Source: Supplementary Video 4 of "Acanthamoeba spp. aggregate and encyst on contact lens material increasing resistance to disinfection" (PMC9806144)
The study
The authors place trophozoites (the motile form) of six Acanthamoeba strains on seven soft contact lens materials and a no-lens polystyrene control, and follow their behaviour for 72 h.

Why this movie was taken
It is the time-lapse for one strain, A. griffini ATCC 50702 (genotype T3, from a keratitis case). About 3,000 trophozoites per well were added in ¼ Ringer's solution, without nutrients. Eight labelled panels: lehfilcon A, comfilcon A, senofilcon A (top); samfilcon A, fanfilcon A, omafilcon A (middle); etafilcon A, No Lens (bottom); clock and scale bar bottom right. Brightfield images (4×, 2×2 stitched) were converted to black and white: white particles are amoebae, and there is no fluorescent marker. Imaged every 3 min for 12 h, then for 30 min each at 24, 48 and 72 h, so the clock jumps. Lenses are bowl-shaped; the control well is flat. Scale bar 2000 µm.

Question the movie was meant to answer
How do the number, size and distribution of particles change over time on each material, and do the materials differ?

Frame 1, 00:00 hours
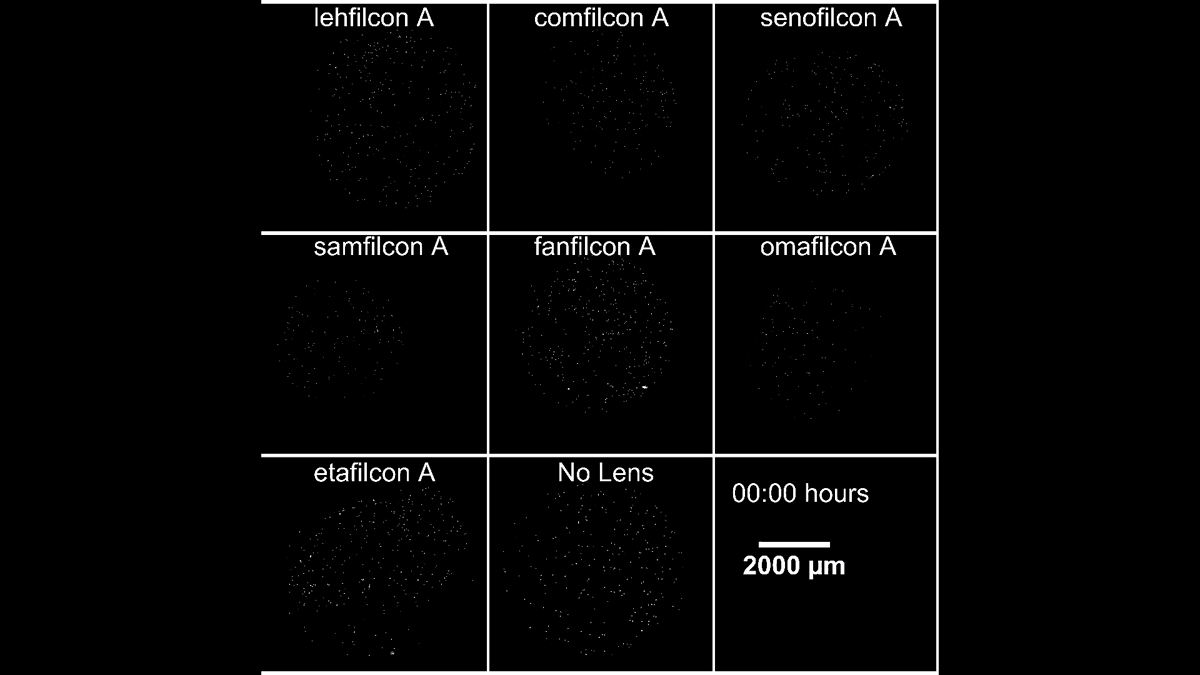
Each particle is one or a few *Acanthamoeba griffini* trophozoites, the motile feeding stage, newly settled on a lens or on bare polystyrene. A trophozoite is known to crawl by actin-driven extension of a broad pseudopod and spiny acanthopodia, gripping the substrate through surface adhesins such as the mannose-binding protein. It normally grazes on bacteria. In ¼ Ringer's it has nothing to eat, so over 72 h it may keep searching, gather with neighbours, detach, or round up and encyst. The experiment probes whether polymer chemistry and surface texture bias those choices, since grip on the lens competes with grip between cells.

At time zero the amoebae are almost all dispersed: every panel holds small, separate specks across a roughly circular area, with no large clusters. The only notably larger particles, one in fanfilcon A and a fainter one in etafilcon A, could be small clumps carried over from seeding, or debris.

Particles already look sparser and fainter on samfilcon A, omafilcon A and comfilcon A than on fanfilcon A, lehfilcon A or etafilcon A. This is too early to call a material preference; uneven settling, and focus or thresholding on curved lenses, probably contribute, and far fewer than 3,000 particles register anywhere. Each panel is therefore best compared with its own start.

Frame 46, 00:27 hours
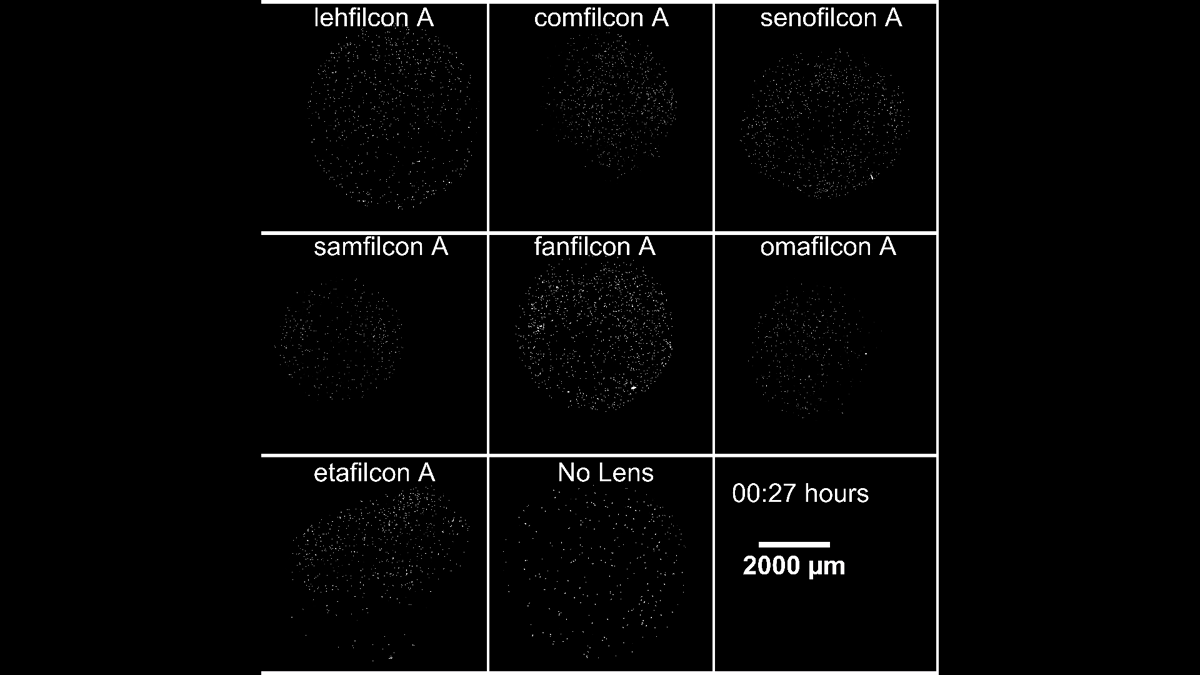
Many more trophozoites become detectable on the lenses, probably because cells are still sinking onto the curved surfaces, attaching and flattening into the focal plane. Every lens panel gains small particles at a nearly steady pace, roughly doubling to quadrupling on most, while No Lens stays roughly constant. Division cannot explain this: *Acanthamoeba* is known to need many hours per cycle even when fed, and these cells are starved. A cell of this size should sink several millimetres within minutes, so the continued rise probably also reflects spreading cells, or improving focus on the lenses, crossing the detection threshold.

Fanfilcon A becomes densest, with a slight concentration near one edge, but most amoebae remain single and cell-cell aggregation has not clearly begun. Etafilcon A fills mainly on one side, suggesting tilt or uneven settling.

The earlier ranking does not hold: comfilcon A, initially sparse, now shows more particles than No Lens, so time zero is a poor baseline for the lenses.

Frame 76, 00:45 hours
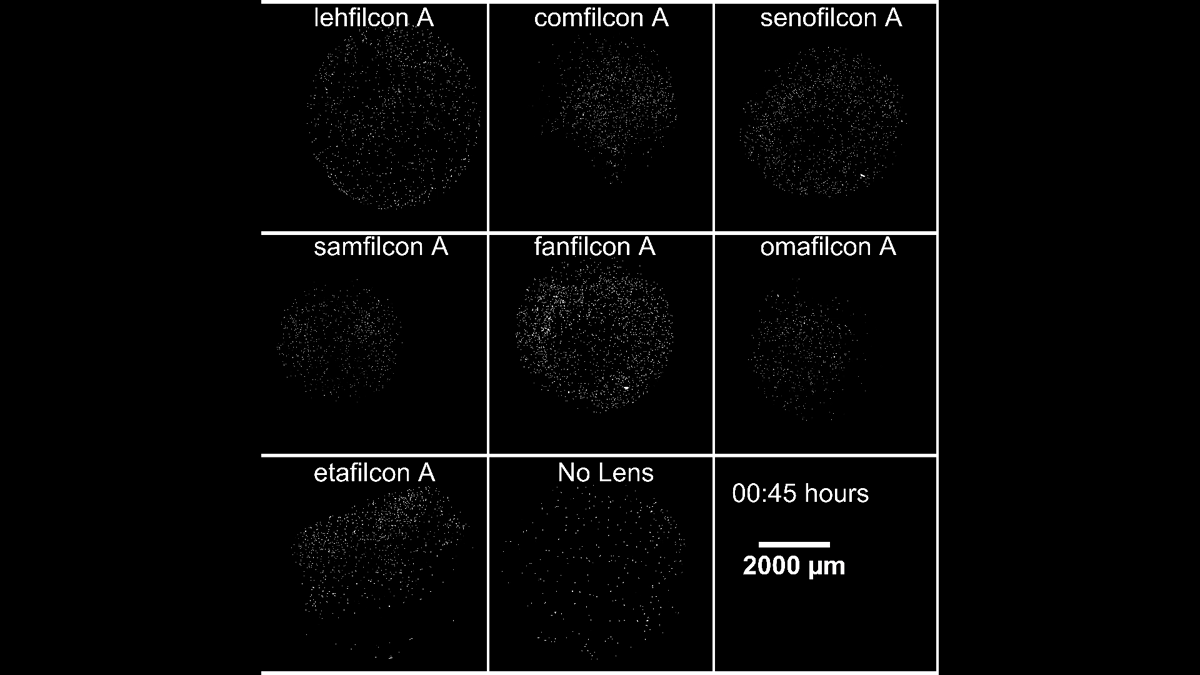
The starved trophozoites are still accumulating as detectable single cells on the lenses, while the flat polystyrene control stays level. Particle density climbs on all seven lenses, lehfilcon A and omafilcon A included, with the largest proportional gain on samfilcon A, which began sparse. A lens-only rise lasting this long probably means cells are moving down the slopes and spreading into view; it does not yet show stronger adhesion to lens polymer than to plastic.

On fanfilcon A, amoebae crowd into a patch inside one edge, and on etafilcon A the dense side fills further while the far side stays nearly empty. The cells in these areas remain mostly separate, so this is crowding rather than established cell-cell adhesion, though it raises the chance of contact.

The large bodies on fanfilcon A and senofilcon A shift inward by roughly 200–250 µm, about 11–14 µm per minute. That is close to the crawling speed of about 12 µm per minute reported for *Acanthamoeba* trophozoites (PMC8398851), but passive sliding or lens movement is at least as likely.

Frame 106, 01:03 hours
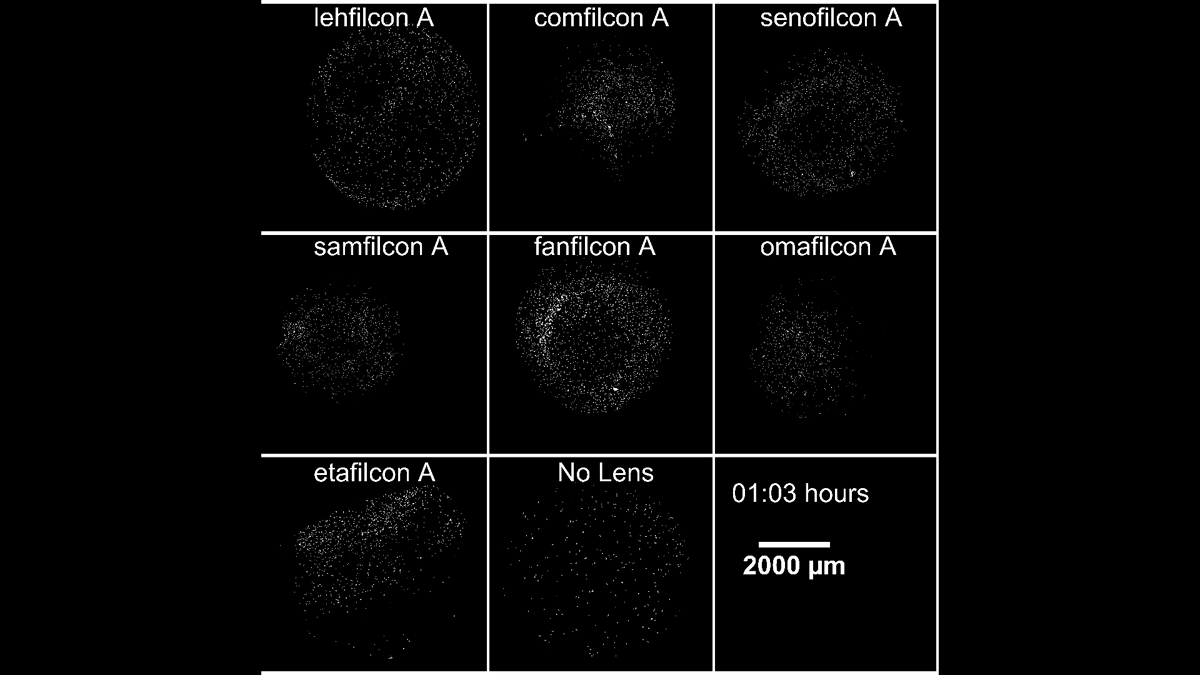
The amoebae are shifting from simply accumulating to gathering locally, and the first clusters may now be forming where cells are most crowded. On fanfilcon A, the loose patch inside one edge condenses step by step into a crescent over 1 mm long, where many particles touch or merge, while the lens centre stays thinly populated without emptying. Comfilcon A gains a short streak of larger particles, and samfilcon A a small dense patch near one edge. Senofilcon A becomes ring-like: its outer margin draws in by roughly 80 µm and cells collect around a middle that was already sparse, although poor focus there could contribute.

Crawling could cover these distances, and contacts made in crowded regions may then be held by cell-cell adhesion. Weakly attached cells collecting along a tilt or fold, or carried by slow flow, would look similar. Cells that move inward yet stop at a crescent or ring do not fit a simple descent to the lowest point of the bowl.

On No Lens the cells remain dispersed, as expected at lower density on a flat surface, so a material effect is not yet separable from lens shape.

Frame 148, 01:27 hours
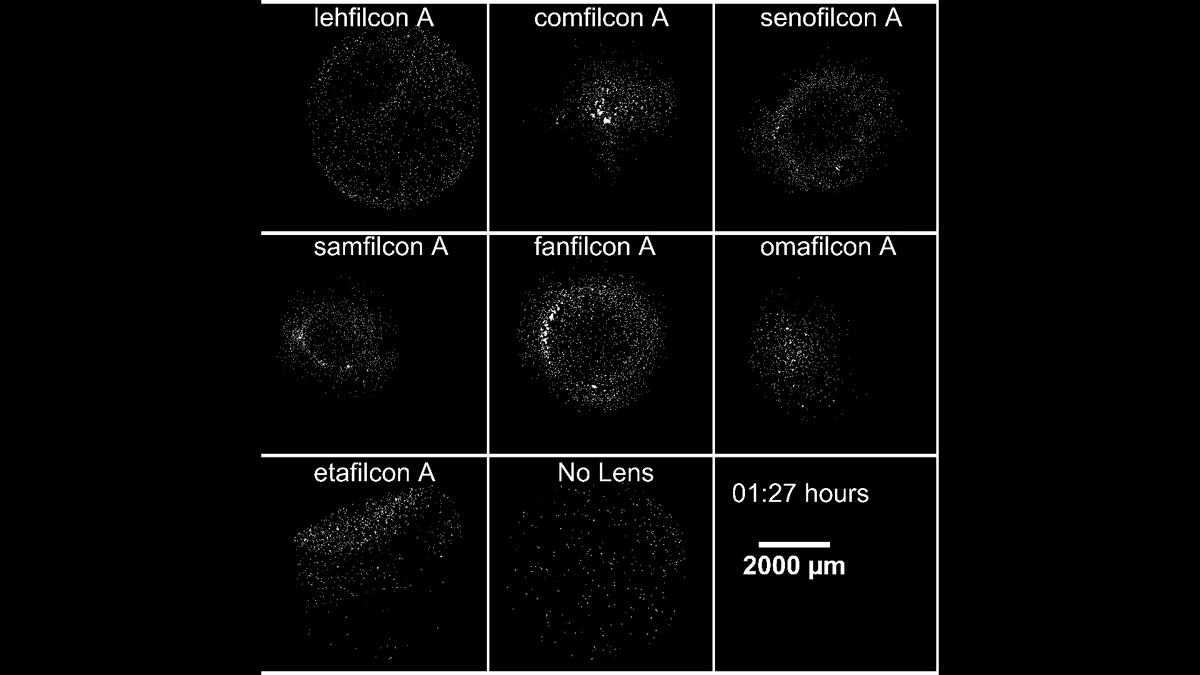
The amoebae are now aggregating: crowded trophozoites merge into compact multicellular clumps, too quickly for division to explain. On comfilcon A, the loose streak yields a few larger bodies by about 01:12, which enlarge and draw together into clumps up to roughly 200 µm across, several cell widths. On fanfilcon A, the crescent breaks into a row of discrete clumps, suggesting each gathers its nearest neighbours. Smaller clusters appear on the inner edges of narrowing rings in senofilcon A and samfilcon A, so those sparse centres are probably not just poor focus.

Crawling or sliding probably brings the cells together, and cell-cell adhesion then retains them; the molecules are not visible here. The older clump on fanfilcon A travels about 600 µm while the crescent barely moves, which argues against whole-lens movement. Its pace of about 25 µm per minute is roughly twice the crawling speed reported for *Acanthamoeba* (PMC8398851), so sliding or slow flow is the likelier cause.

Omafilcon A and etafilcon A show denser areas but only small clusters. Lehfilcon A and No Lens remain dispersed. Lehfilcon A therefore shows that being on a lens does not by itself cause early clustering.

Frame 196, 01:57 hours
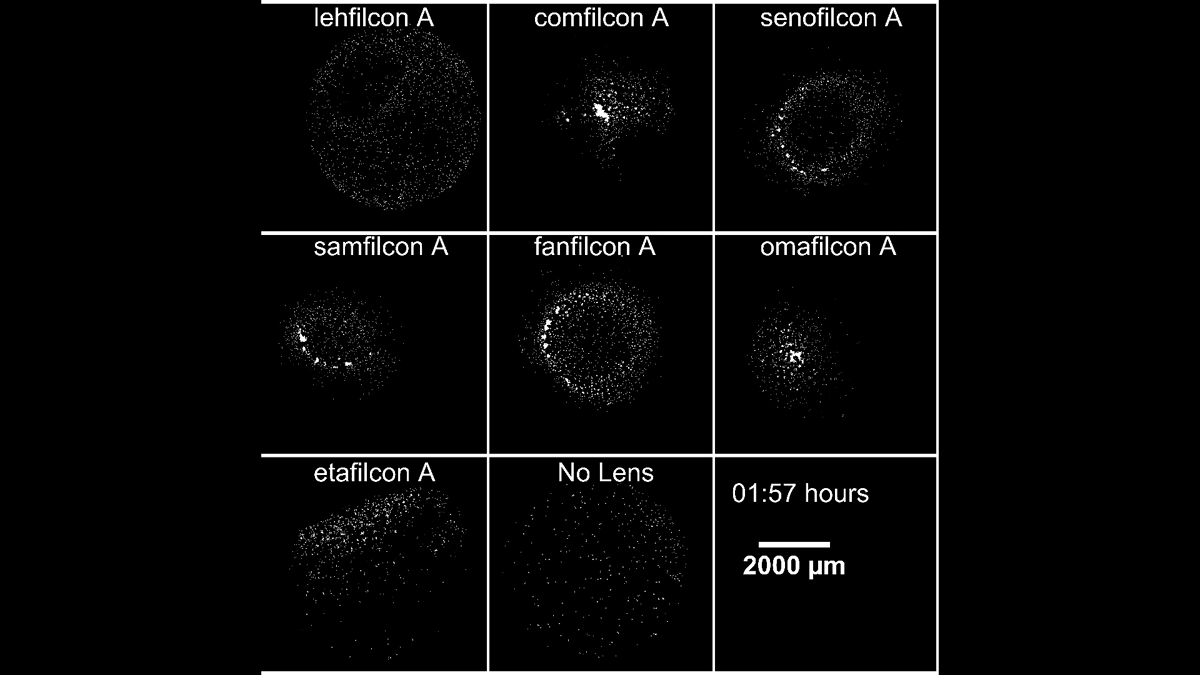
The amoebae have moved from making small clumps to merging them. On comfilcon A, neighbouring clumps join first into a branched mass and then into one compact body roughly 400-500 µm long, probably well over a hundred cells. Omafilcon A now follows: its loose cloud forms several small clusters by about 01:42, then a central aggregate, so it was delayed rather than resistant.

On senofilcon A and samfilcon A, the inner rim breaks into separate clumps, while fanfilcon A's row condenses into fewer, better separated ones. Such beading suggests that each clump captures nearby cells and depletes the gaps; a chemical attractant is possible but not shown. All three lenses carry their clumps on the same side, hinting at shared tilt or flow that concentrates cells before adhesion holds them.

Etafilcon A gains only small clusters. Lehfilcon A and No Lens stay dispersed, but No Lens is also sparser, so low encounter rate could explain it.

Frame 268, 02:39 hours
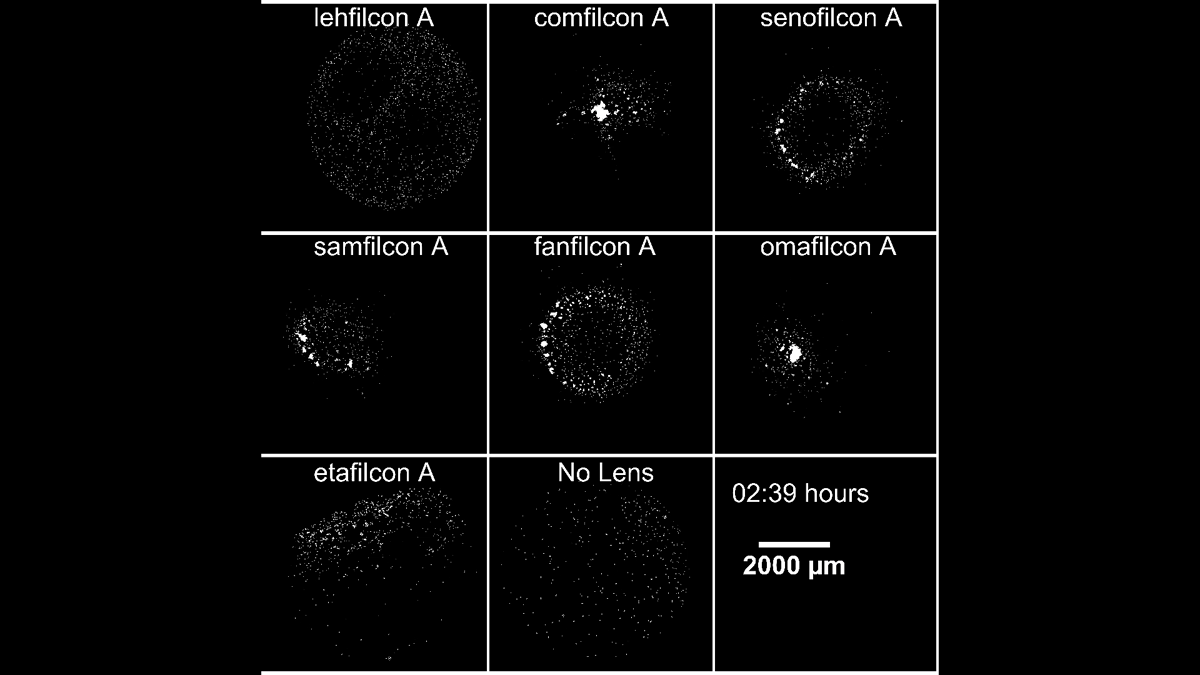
The aggregates are now consolidating mainly by drawing in and rounding up what is already close by. On omafilcon A, several touching clusters fuse within the first 6 to 12 minutes into one body that ends roughly 300 by 500 µm, while the surrounding halo of single trophozoites thins. On comfilcon A, the central clump becomes blockier, and the trail of singles beside it fades. A burst of merging followed by slow recruitment fits cells that stick on contact, with adhesion between neighbours probably outcompeting grip on the lens.

Fanfilcon A, senofilcon A and samfilcon A instead keep rows of separate clumps that barely travel, and small secondary clusters spread around more of the fanfilcon A ring. Their capture range is therefore probably short, and lens shape may decide whether one centre or many form.

Etafilcon A gains only small clusters. Lehfilcon A stays dispersed despite exceeding No Lens in density, so sparse cells alone are a weaker explanation for it. Falling particle counts elsewhere need not mean cell loss.

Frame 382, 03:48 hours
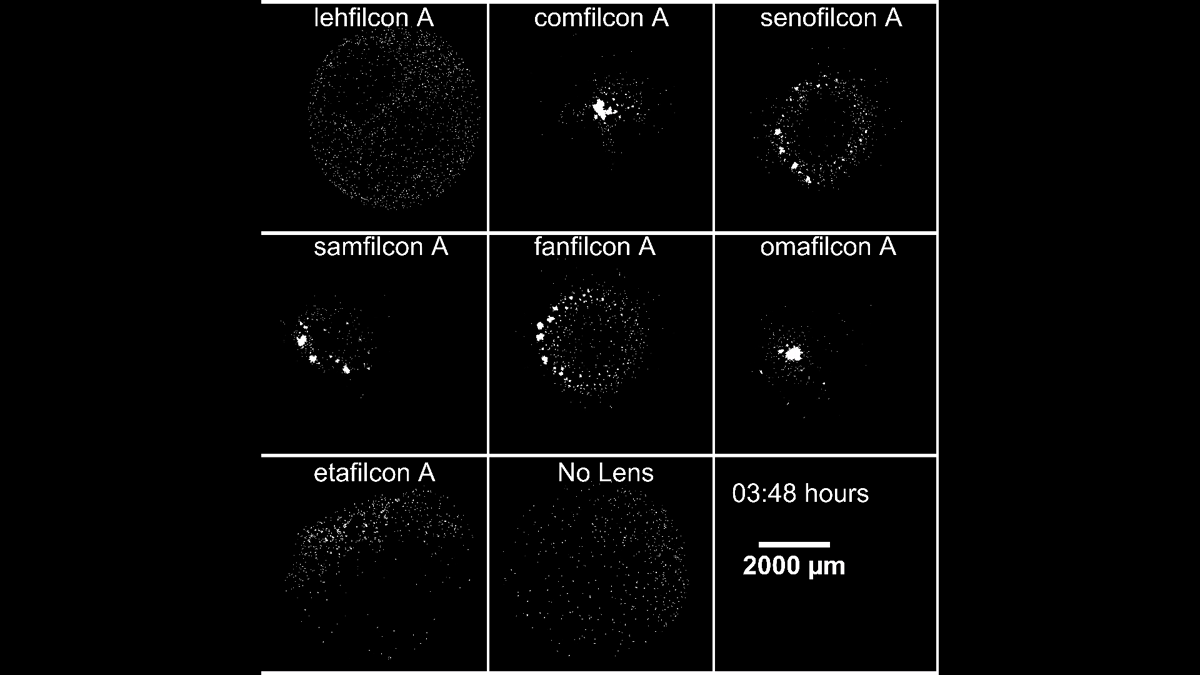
The aggregates are coarsening: nearby clumps fuse and take in the singles between them, but wider gaps persist. On senofilcon A, crowded clumps resolve into about four compact ones roughly 500–600 µm apart, and on samfilcon A the row condenses into three main bodies. This supports a short capture range, with each clump emptying its surroundings. Crawling on adhesive contacts probably brings the cells in, though clumps may also slide.

On comfilcon A, neighbouring clusters join the main mass as a side arm at about 03:12–03:24, so growth there still includes fusion as well as recruitment of singles. Omafilcon A's mass stays lobed for most of the hour, then becomes more compact as its halo thins. Such rounding suggests cohesion among cells that can still rearrange, rather than fixed, encysted cells.

Etafilcon A holds only small clusters, while lehfilcon A and No Lens remain dispersed. The No Lens amoebae become somewhat denser along one side without clumping, so mild crowding alone is not enough.

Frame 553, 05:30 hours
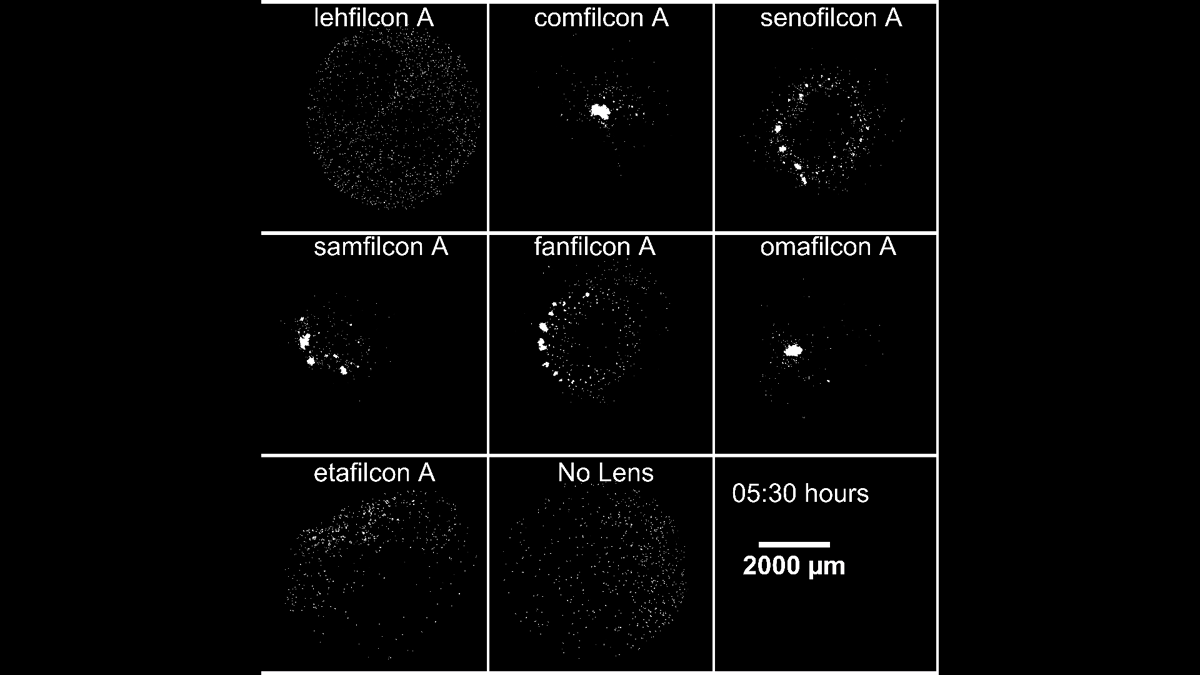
The large aggregates are now compacting more than growing, which fits cohesive cells rearranging to maximise contact with one another. Comfilcon A draws in its side arm, passing through an elongated form to a compact oval by 05:30. Omafilcon A absorbs a satellite clump by about 04:21, then shrinks to a smaller outline as its halo thins. Cells probably pile up in depth, so a smaller outline need not mean fewer amoebae.

On fanfilcon A, two adjacent clumps fuse by about 04:09. Two others, separated by roughly 450 µm at 04:15, then move toward each other at about 5 µm per minute and join by about 05:27, while the fused body beside them hardly moves. Fusion is therefore not confined to immediate neighbours, and independent crawling of cell groups fits better than whole-lens drift, though sliding is possible. From about 04:39, single amoebae also appear outside the ring, so some are probably still roaming, although changing detection could contribute.

Etafilcon A's small clusters become less prominent as singles spread across the lens, suggesting weak, reversible contacts. No Lens gains particles, especially along its dense side, without clumping; lehfilcon A also stays dispersed.

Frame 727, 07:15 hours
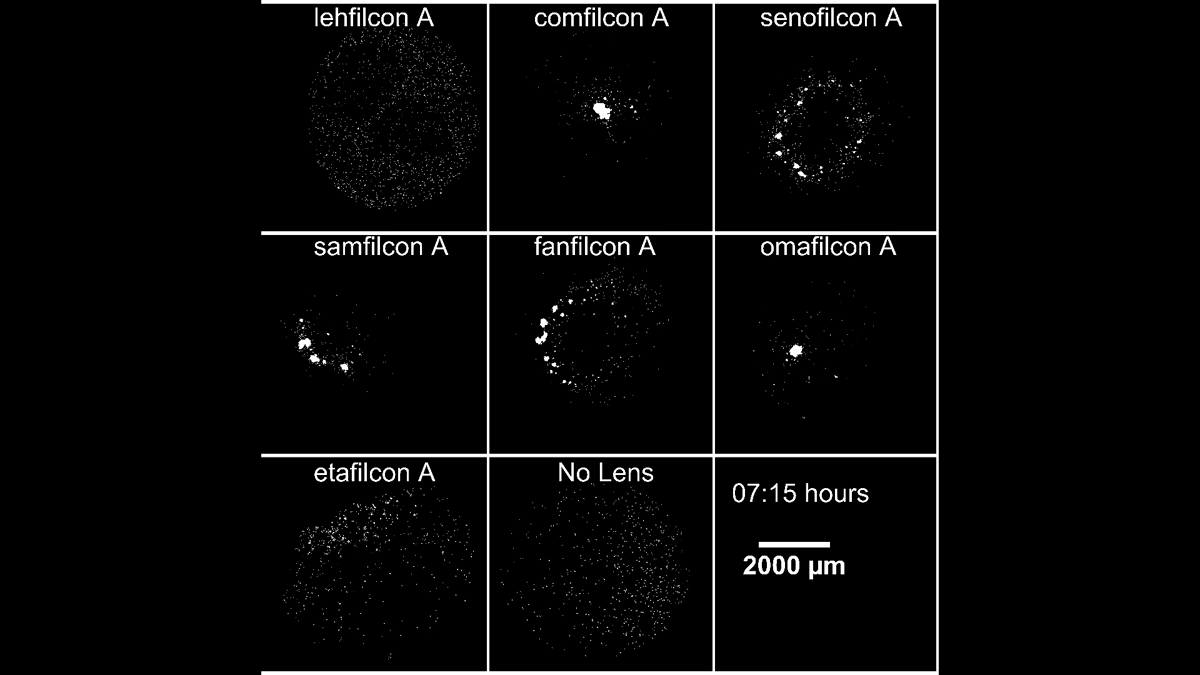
The system has split into two steady behaviours: cohesive clumps keep reshaping, while unclumped amoebae spread out. On omafilcon A the mass rounds from a wide oval roughly 500 µm long to about 350 µm across, and comfilcon A's changes orientation and outline with little obvious growth. Both fit cells still exchanging neighbours inside the aggregate.

On fanfilcon A the two largest clumps first draw apart, opening a gap of about 400 µm by 06:36, then close to about 120 µm, the lower one bulging sideways and then reaching toward its neighbour. Their approach is therefore not a steady attraction. Singles and small clusters on the rest of the ring thin out. Samfilcon A's inner singles also fade as its row condenses. Recruitment is likely, but some cells may have dispersed or gone undetected. Senofilcon A keeps separate clumps, so fusion has become slow, probably because nearby cells are depleted.

Etafilcon A's dense band loosens further as singles occupy the middle, and the crowded side of No Lens broadens inward without clumping. Random crawling would do this, though drift is possible. Lehfilcon A also stays dispersed, its sparser sector partly filling, so dispersal there need not mean immobility.

